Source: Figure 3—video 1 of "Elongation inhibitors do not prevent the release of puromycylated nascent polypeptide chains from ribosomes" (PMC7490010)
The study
Puromycin is joined to growing protein chains and is used to mark where translation occurs. The authors test, with biochemistry and live imaging, whether pretreatment with elongation inhibitors keeps puromycin-labelled chains on ribosomes.

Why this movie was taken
It follows a translation reporter in live HEK-293FT cells. Green is a GFP-tagged antibody fragment (scFv-GCN4-sfGFP) that binds SunTag repeats as they emerge from the ribosome; polysomes translating the reporter appear as bright spots over diffuse cytoplasmic GFP. Four fields: top left, no drug label (untreated control); top right, puromycin only; bottom left, cycloheximide (CHX, 355 µM) then puromycin; bottom right, emetine (EMT, 54 µM) then puromycin. Inhibitors were added 4 min before imaging, puromycin (220 µM) about 60 s into it; red "Puro" marks its presence. Spinning disk confocal, 100x, 37°C. Each panel has its own clock (min:s), about 8 min in total; fields were imaged on average every 5.4 s and frames were duplicated to align panels. Scale bar 10 µm.

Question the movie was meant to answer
Do the GFP spots change after puromycin, how soon, and does either inhibitor alter this?

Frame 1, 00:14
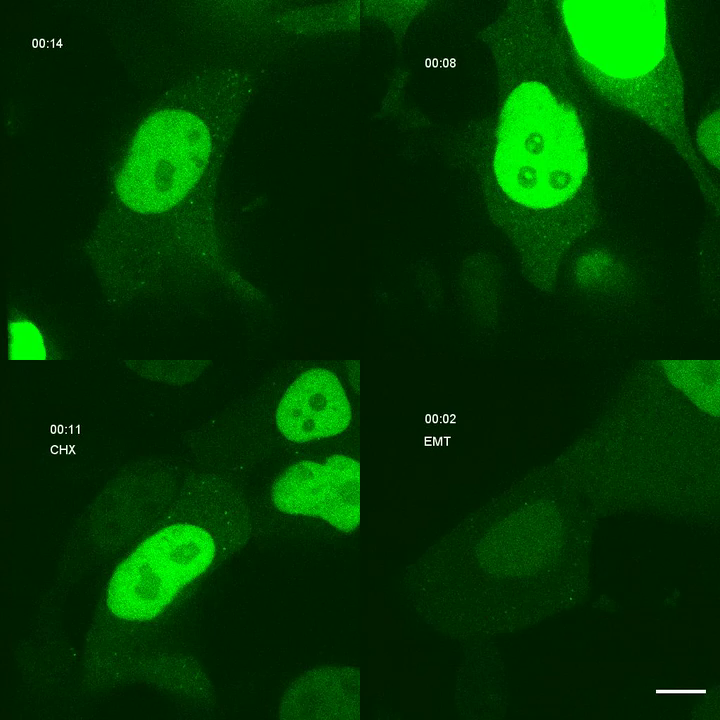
These HEK-293FT cells report translation through nascent chains: as ribosomes move along the reporter mRNA, SunTag repeats emerge from their exit tunnels and bind scFv-GCN4-sfGFP. Many antibody fragments per chain, and several chains per mRNA, make a polysome a bright point above the unbound pool. Much of that pool sits in the nucleus, probably through a nuclear localisation signal, as is common in SunTag designs; nucleoli largely exclude it. This keeps the cytoplasm dim enough for spots to show.

Puromycin mimics the end of an aminoacyl-tRNA, enters the ribosomal A site and accepts the growing chain, which normally then leaves the ribosome. Cycloheximide and emetine block translocation, from the large and small subunit respectively; both bind the E site, away from the peptidyl-transferase centre (PMC7490009). The test is whether such stalling holds puromycylated chains in place; if they escape, the scFv signal should disperse.

No puromycin is present yet. Cytoplasmic spots are visible in all four fields: numerous in the untreated cell, fine in the puromycin-only cells and sparser with cycloheximide. The emetine cell expresses little reporter, yet about twenty faint, distinct spots stand out in its cytoplasm. After about four minutes of inhibitor, the remaining spots fit nascent chains held on stalled polysomes, but one frame cannot show stalling. Reporter and scFv levels vary between cells, so each field is best compared with its own start.

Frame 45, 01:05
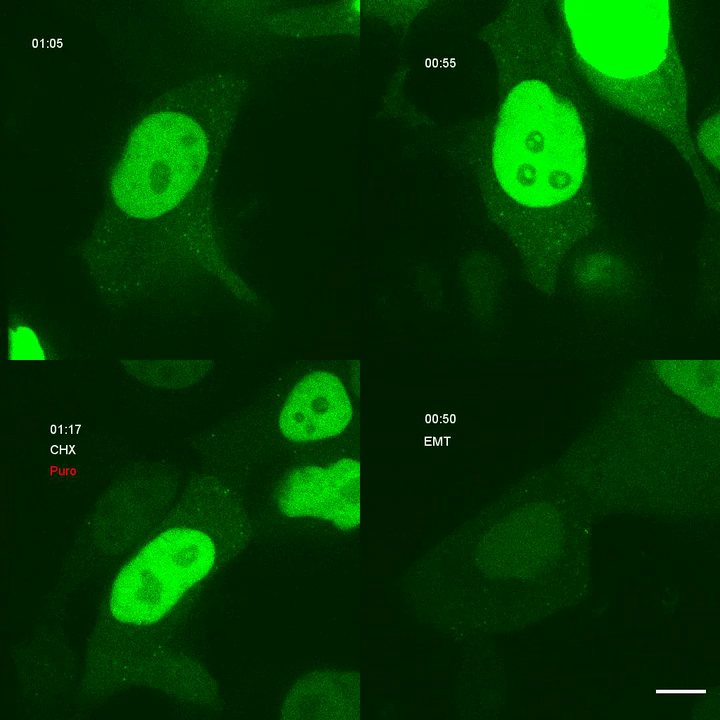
Polysomes still carry nascent SunTag chains in all four fields, and nothing yet resembles mass chain release. The untreated and puromycin-only cells, both still without puromycin, keep many cytoplasmic spots. Ongoing initiation probably replaces the chains that finish, so the population stays steady. Individual spots shift or vanish between samples and others appear, as expected if polysomes diffuse through a thin optical section; one lost spot is therefore not a release event. The dim emetine cell, also before puromycin, has held about twenty spots through its first 50 s, beside the nucleus as well as near the cell edge. Stalled polysomes are thus neither running off nor being lost without puromycin over this short window.

Only the cycloheximide cell has now received puromycin, at some point between 00:54 and 01:11 on its own clock. Its spots remain beside the nucleus and in the cytoplasm farther away, without a clear drop. Retention of puromycylated chains on stalled ribosomes would look like this, but so would a drug that has barely entered the cell or reacted. With 6 to 23 s of exposure, this frame cannot separate the two.

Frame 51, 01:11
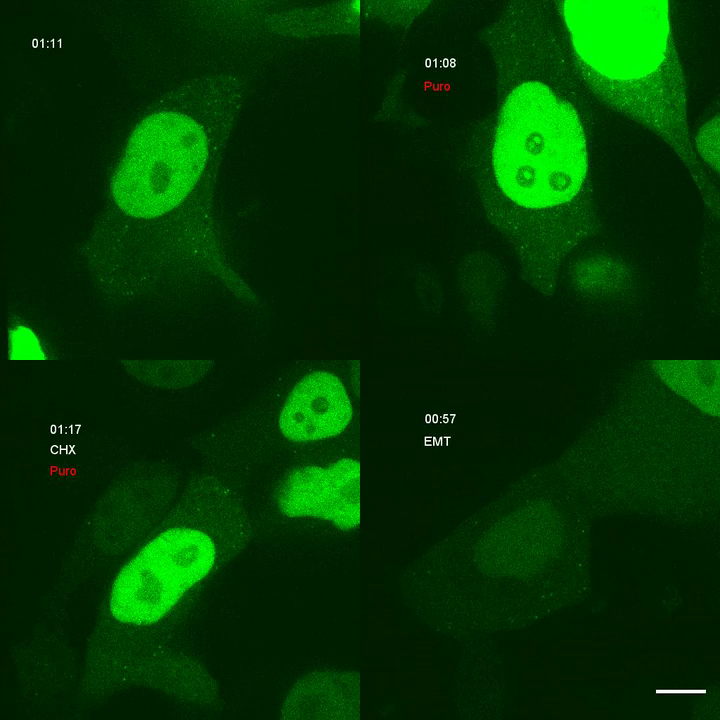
Puromycin has now reached the puromycin-only cells, at some point between 00:55 and 01:08 on their clock, but their polysomes still hold scFv-bound nascent chains. Spots persist in the cytoplasm below the nucleus and in the brighter neighbour, with no clear loss and no obvious rise in diffuse signal. With at most about 13 s of exposure, this is probably a lag: the drug must enter the cell and win the A site against aminoacyl-tRNA, and a polysome dims fully only once most of its ribosomes have lost their chains. These ribosomes are not blocked by an inhibitor, so they should keep offering puromycin an open A site.

The untreated cell keeps its spots. The emetine cell, still without puromycin, shows a different set of faint spots, including several along its lower edge, so stalled polysomes probably still move through the optical section. The cycloheximide panel repeats its 01:17 image and adds no evidence.

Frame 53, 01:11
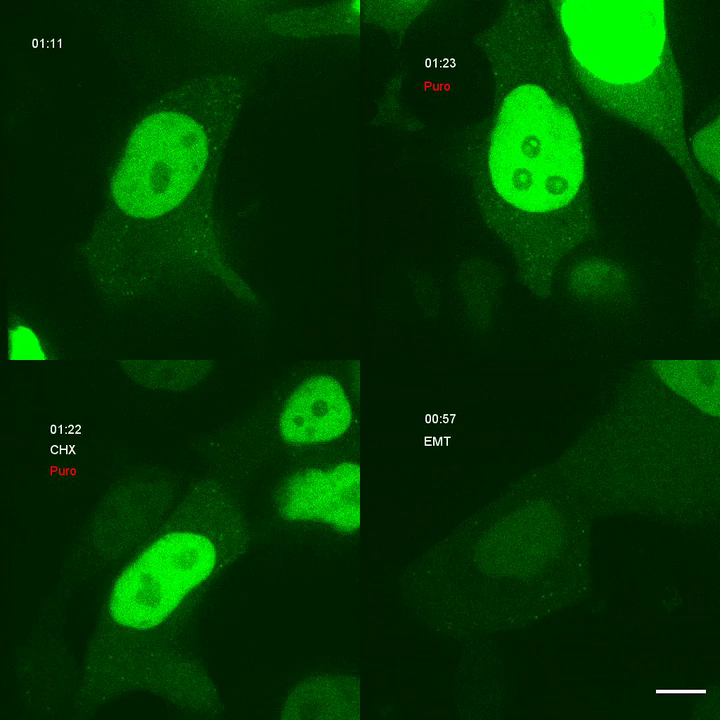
Puromycin-only polysomes still hold most of their nascent chains. After 15 to 28 s of exposure, the cytoplasm below the nucleus carries about as many fine scFv spots as before the drug. Only the brighter neighbour's cytoplasm looks smoother, with fewer distinct spots, so release may be starting there. A cell could also pass through a stage of partial release: each ribosome that transfers its chain to puromycin takes some scFv from the polysome, so a spot should fade in steps while other ribosomes still hold theirs. The freed chains would carry their scFv into the cytoplasm, but no clear rise in diffuse signal is visible.

The cycloheximide cells, 11 to 28 s into puromycin, also keep their spots, beside the nucleus and farther away; some look fainter, but their number has not fallen. Both fields have shifted slightly, and a change of focal plane could dim spots without any chain release, so this frame shows neither clear release nor an inhibitor effect. The untreated and emetine panels repeat earlier images, so they cannot serve as controls for this interval.

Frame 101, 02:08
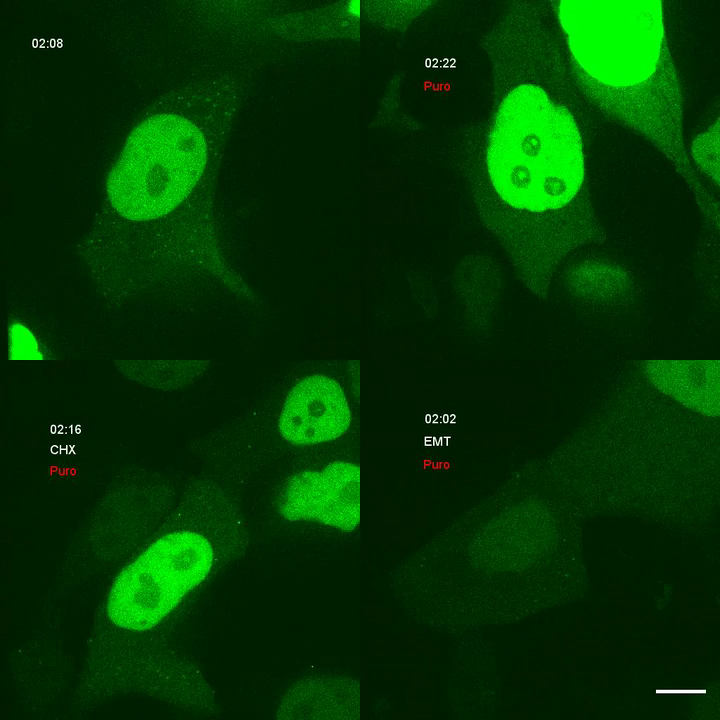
Puromycin-only polysomes have now shed nearly all their visible nascent chains. Spots below the nucleus were still at full number at 01:23, fell to about half between 01:34 and 01:40, and were almost gone by 02:00, leaving smooth cytoplasm at 02:22. With label from 00:55 to 01:08, half the loss takes about 30 to 40 s and most of it a minute, after a short lag. Nucleoli remain sharp, so defocus is an unlikely cause, and the untreated cell keeps its spots, arguing against general bleaching or depletion of scFv. Chain transfer to puromycin followed by dispersal fits best; released SunTag chains can still bind scFv, but singly they are probably too dim and mobile to stand out.

The two inhibitors now differ. Cycloheximide-treated cells still carried nearly their full set of spots at 02:01 and 02:11, and show perhaps a quarter fewer at 02:16, about 65 to 80 s after label; at this age the puromycin-only polysomes were already empty, so cycloheximide delays release. Emetine-treated polysomes kept about twenty spots until 01:33, then fell to about a dozen by 02:02, 49 to 65 s after label. The nuclear edge is about as sharp across this drop, and the untreated cell is unchanged, so chain release despite emetine is the better reading.

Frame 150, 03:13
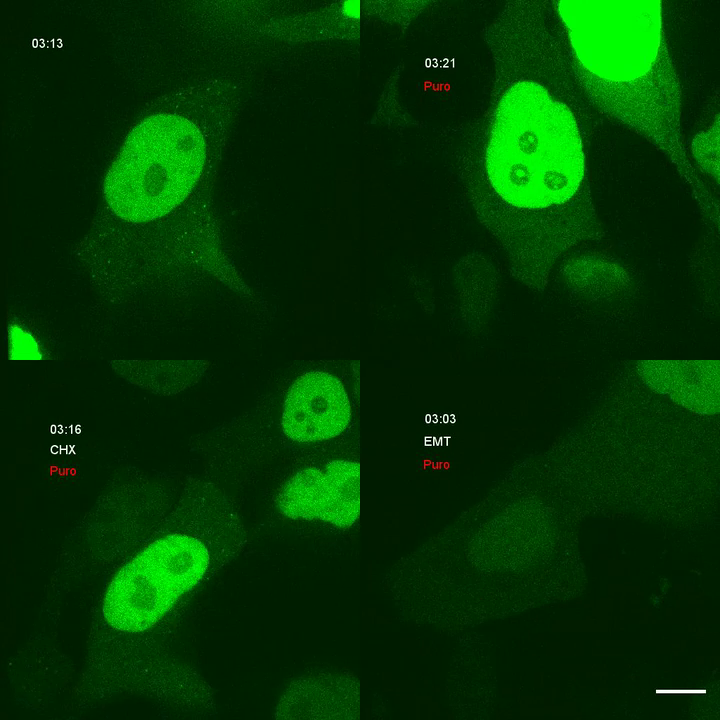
Puromycin-only polysomes stay empty: the cytoplasm below the nucleus remains smooth from 02:22 to 03:21, with no sustained return of spots. Ribosomes that initiate anew are probably puromycylated before enough SunTag emerges to rebuild a bright polysome. The untreated cell still carries many spots at 03:13, so imaging alone does not abolish them.

Cycloheximide-treated polysomes release their chains more slowly or less completely. Roughly two minutes after puromycin, about fifteen spots remain beside the nucleus and in neighbouring cells, from just over twenty before the drug. Their visible number rises and falls between samples, as expected for polysomes crossing the optical section, so the decline over this minute is gradual. Cycloheximide probably leaves many ribosomes in a state that accepts puromycin poorly, or slows departure of labelled chains; the reporter cannot tell unreacted chains from puromycylated ones still held.

Emetine-treated polysomes have emptied further: the cell showed five to a dozen spots between 02:10 and 02:57 and only about three at 03:03, 110 to 126 s after label, down from about twenty. Its diffuse cytoplasmic signal has barely changed, so fading of the reporter does not explain the loss. Chains therefore probably leave despite emetine, sooner than with cycloheximide but with a longer tail than with puromycin alone.

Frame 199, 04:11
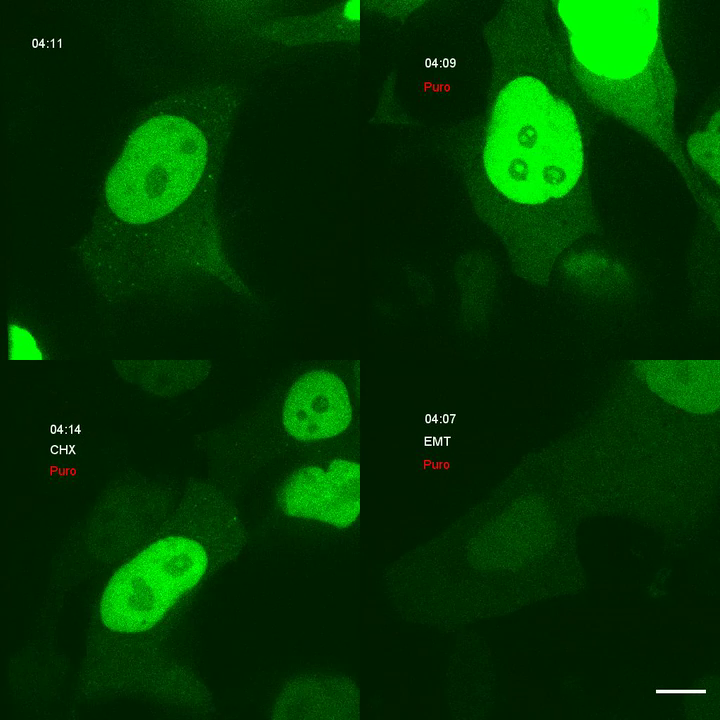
Cycloheximide-treated polysomes keep losing nascent chains, so the drug looks more like a brake on release than a lock. Their spots fell to half the starting number at about 03:20, more than two minutes after label. By about three minutes, one distinct spot and a few faint ones remain in the cytoplasm beside the nucleus, and the scattered spots in the dimmer neighbour are mostly gone. This weakens my earlier "less completely" option in favour of slow release. Probably some stalled ribosomes still reach a state in which the A site accepts puromycin, and their labelled chains then leave. Chains completed before full inhibition could add a little, but that cannot be separated here.

The emetine cell lost its last faint spots at about 03:40 and now, 174 to 190 s after label, has none convincing. Since it began with about twenty, this supports near-complete release despite emetine.

Puromycin-only cytoplasm stays smooth, without recovery. The untreated cell still carries many spots around its nucleus, somewhat fainter than before, so imaging or bleaching may cost some contrast but does not explain near-complete loss.

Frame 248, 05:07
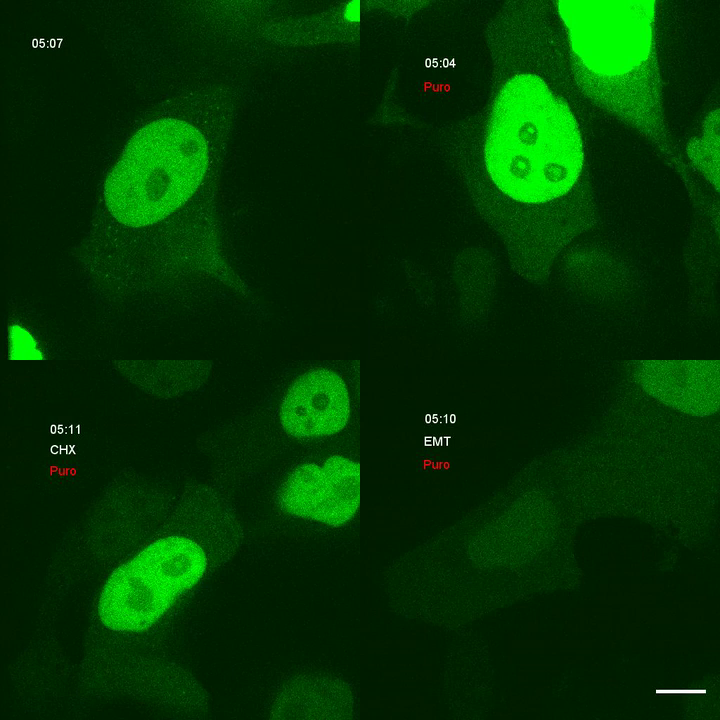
Cycloheximide-treated polysomes have now lost almost all their visible nascent chains, which strengthens the reading of slow release over stable retention. The one distinct spot beside the nucleus at 04:14 is not clear in later samples and, at 05:11, about four minutes after puromycin, only a doubtful faint point or two remains. One polysome could simply have left the optical section, but others moving in should have replaced it if many still held chains. Nuclear scFv stays bright, so loss of the antibody is an unlikely cause.

The untreated cell still shows spots around its nucleus, some faint, so ongoing translation keeps supplying SunTag chains under the same kind of imaging. Puromycin-only cytoplasm remains smooth, without visible recovery while the drug is present. The emetine cell also shows no convincing spots after about four minutes of puromycin, which agrees with release. Its nucleus is becoming narrower and less regular, as if the cell were contracting or shifting in focus; because the spots had gone before this became marked, the shape change is not what emptied the polysomes.

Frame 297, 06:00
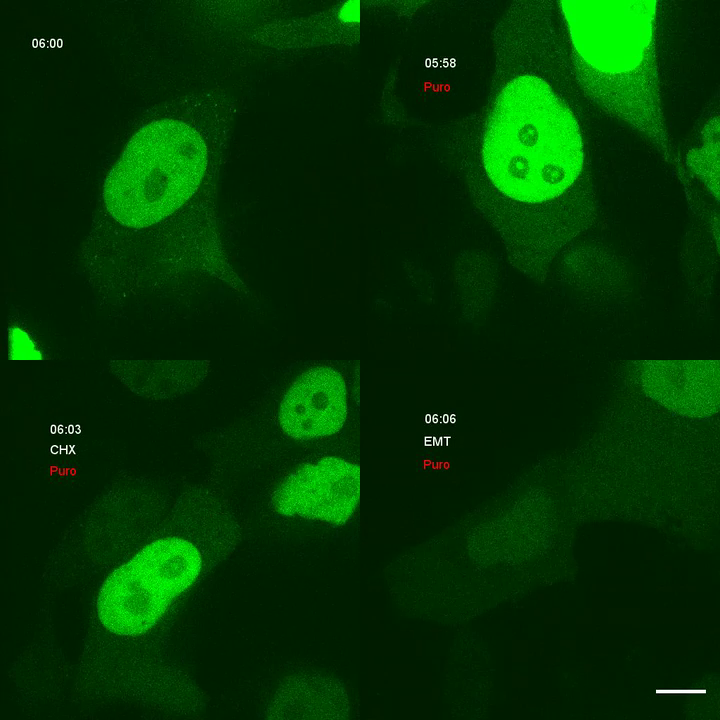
Puromycin-treated polysomes stay without visible nascent chains, so the three treated fields have settled at a similar endpoint. About five minutes after puromycin, the puromycin-only cytoplasm remains smooth, and the cycloheximide cells show at most a doubtful faint point or two near their edges. The emetine cell has no convincing spots, against about twenty at its start.

The reason for non-recovery probably differs. Without an inhibitor, ribosomes can keep initiating, but puromycin should cut chains short before enough SunTag accumulates. With cycloheximide or emetine, blocked elongation should also prevent refilling, so even slow release would eventually empty the polysomes.

The untreated cell still has spots above and below its nucleus at 06:00, in changing positions, as expected if translation continues while polysomes move through the optical section. Cycloheximide therefore appears to have delayed chain loss rather than prevented it. Spot loss shows that chains left the polysome, but does not directly show that they carry puromycin.

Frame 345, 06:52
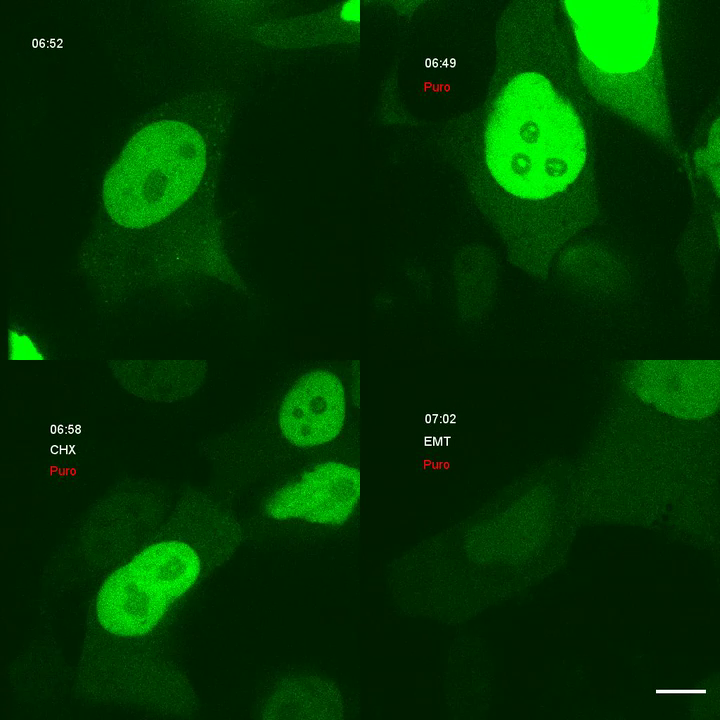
Released polysomes stay empty, and nothing in this interval changes the endpoint. Nearly six minutes after puromycin, the puromycin-only cytoplasm remains smooth and the cycloheximide cells show no convincing spots. A pool of stably held chains should have kept supplying spots as polysomes moved through the optical section, so their continued absence further supports slow but extensive release despite cycloheximide. The emetine cell also stays spotless, though its cell edge has drawn in, leaving less cytoplasm in view.

The untreated cell still forms spots beside and below its nucleus throughout, though they look fainter and fewer by 06:52, at about half their starting number. Bleaching or a small focal change probably contributes; a modest fall in translation cannot be excluded.

In the cycloheximide field, one irregular nucleus draws out into a tapered shape, its tip advancing about 2 µm, probably under cytoskeletal force or as its cell moves. Its scFv stays confined, so the nuclear envelope appears intact, and this deformation says nothing direct about chain release.

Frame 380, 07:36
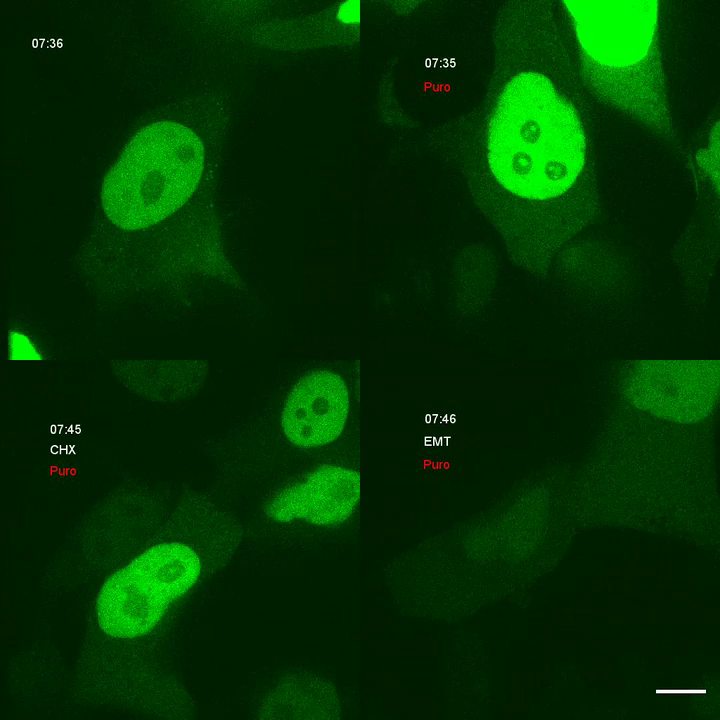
Polysomes in all three puromycin-treated fields remain without visible nascent chains, so the endpoint has not changed more than six minutes after puromycin. The puromycin-only and cycloheximide cytoplasm stays smooth, and the emetine cell shows no convincing spots. Nuclear scFv persists, so the cells have not lost their antibody pool.

The untreated cell still shows about a dozen spots, many in a line beside its nucleus, at 07:36; the samples just before vary from a dozen to about two dozen, at 07:07 and 07:28, as spots come and go. Translation therefore probably continues to the end, although the spots are fainter and average about half their starting number, through bleaching, focal drift, less cytoplasm in the section or a real fall in translation. The same losses cannot account for the nearly empty treated cells, but they make late timing less secure. The strongest evidence stays earlier, when the control was rich in spots: rapid loss with puromycin alone, somewhat slower loss with emetine, and slowest but nearly complete loss despite cycloheximide. Neither inhibitor visibly held SunTag chains on polysomes to the end.

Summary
In these HEK-293FT cells, scFv-GCN4-sfGFP binds SunTag chains as they emerge, so a polysome carrying many chains shines above the unbound pool. Puromycin mimics aminoacyl-tRNA and accepts the growing chain; once the chain leaves the ribosome, its scFv disperses and the polysome dims.

All four fields began with spots, about twenty even in the dim emetine cell. In the puromycin-only cell, label arrived between 00:55 and 01:08; spots were at full number at 01:23, half gone by 01:34 to 01:40 and nearly all gone by 02:00, without later recovery. The emetine cell, labelled between 00:57 and 01:13, kept its spots until 01:33, had about half left by 02:02, few at 03:03 and none convincing after about 03:40. In the cycloheximide cells, labelled between 00:54 and 01:11, polysomes emptied most slowly: nearly full at 02:11, half by about 03:20, few at 04:14 and almost none by 05:11.

The untreated cell kept most of its spots until about 04:30, then declined to about half by the end, through bleaching, focal drift, less cytoplasm in view or reduced translation. Nuclear scFv persisted in every field.

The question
Yes, the spots change: with puromycin alone, polysomes lose half their visible spots about 30 to 40 s after label and nearly all within about a minute (compare 00:08, 01:23 and 03:21). Emetine-treated polysomes reach half at about 45 to 60 s, with a tail to about 03:40 (00:57, 02:02, 03:03). Cycloheximide delays half-loss to more than two minutes but does not prevent it (01:22, 03:16, 06:03). Other work agrees: neither inhibitor ultimately stops puromycin from releasing chains, and emetine did not prevent their release in U-2OS cells imaged with SunTag after fixation (PMC7490009).

The movie answers clearly that neither inhibitor kept chains on polysomes. The order of speeds is less certain: there is one field per condition, label times are known only to about 15 s, and a spot vanishes once it falls below detection, not when its last chain leaves. The inhibitor-only period lasts just about a minute, during which spots were steady, and the reporter cannot identify puromycylated chains.

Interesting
1. Nucleoli of the puromycin-only cell have a dark ring around a brighter core, already at 00:08 and still at 07:35. The core may be a nucleoplasm-like cavity that admits scFv. The pattern is clear; its meaning is a guess. Test by co-imaging nucleolar layer markers and free GFP in z-stacks.

2. Emetine-treated polysomes are modestly enriched near the cell edge in the first minute and a half: about 47% of spots lie within 3 µm of it, where 34% of the cytoplasm lies. Translation could be enriched there, or the thinner periphery could make spots easier to see. Confidence is low, with one cell. Test with single-molecule mRNA labelling and volume imaging, with and without emetine.

3. Nuclei deform in inhibitor-treated cells: one cycloheximide nucleus tapers, mainly between about 05:57 and 06:38, and the emetine nucleus becomes narrower and irregular while its cell edge draws in. Cell contraction or early stress could cause this. The shape changes are fairly clear, but a drug effect is uncertain, since the cells could be moving or shifting focus. Test with inhibitor-only controls, actomyosin inhibition and nuclear-envelope and viability markers.

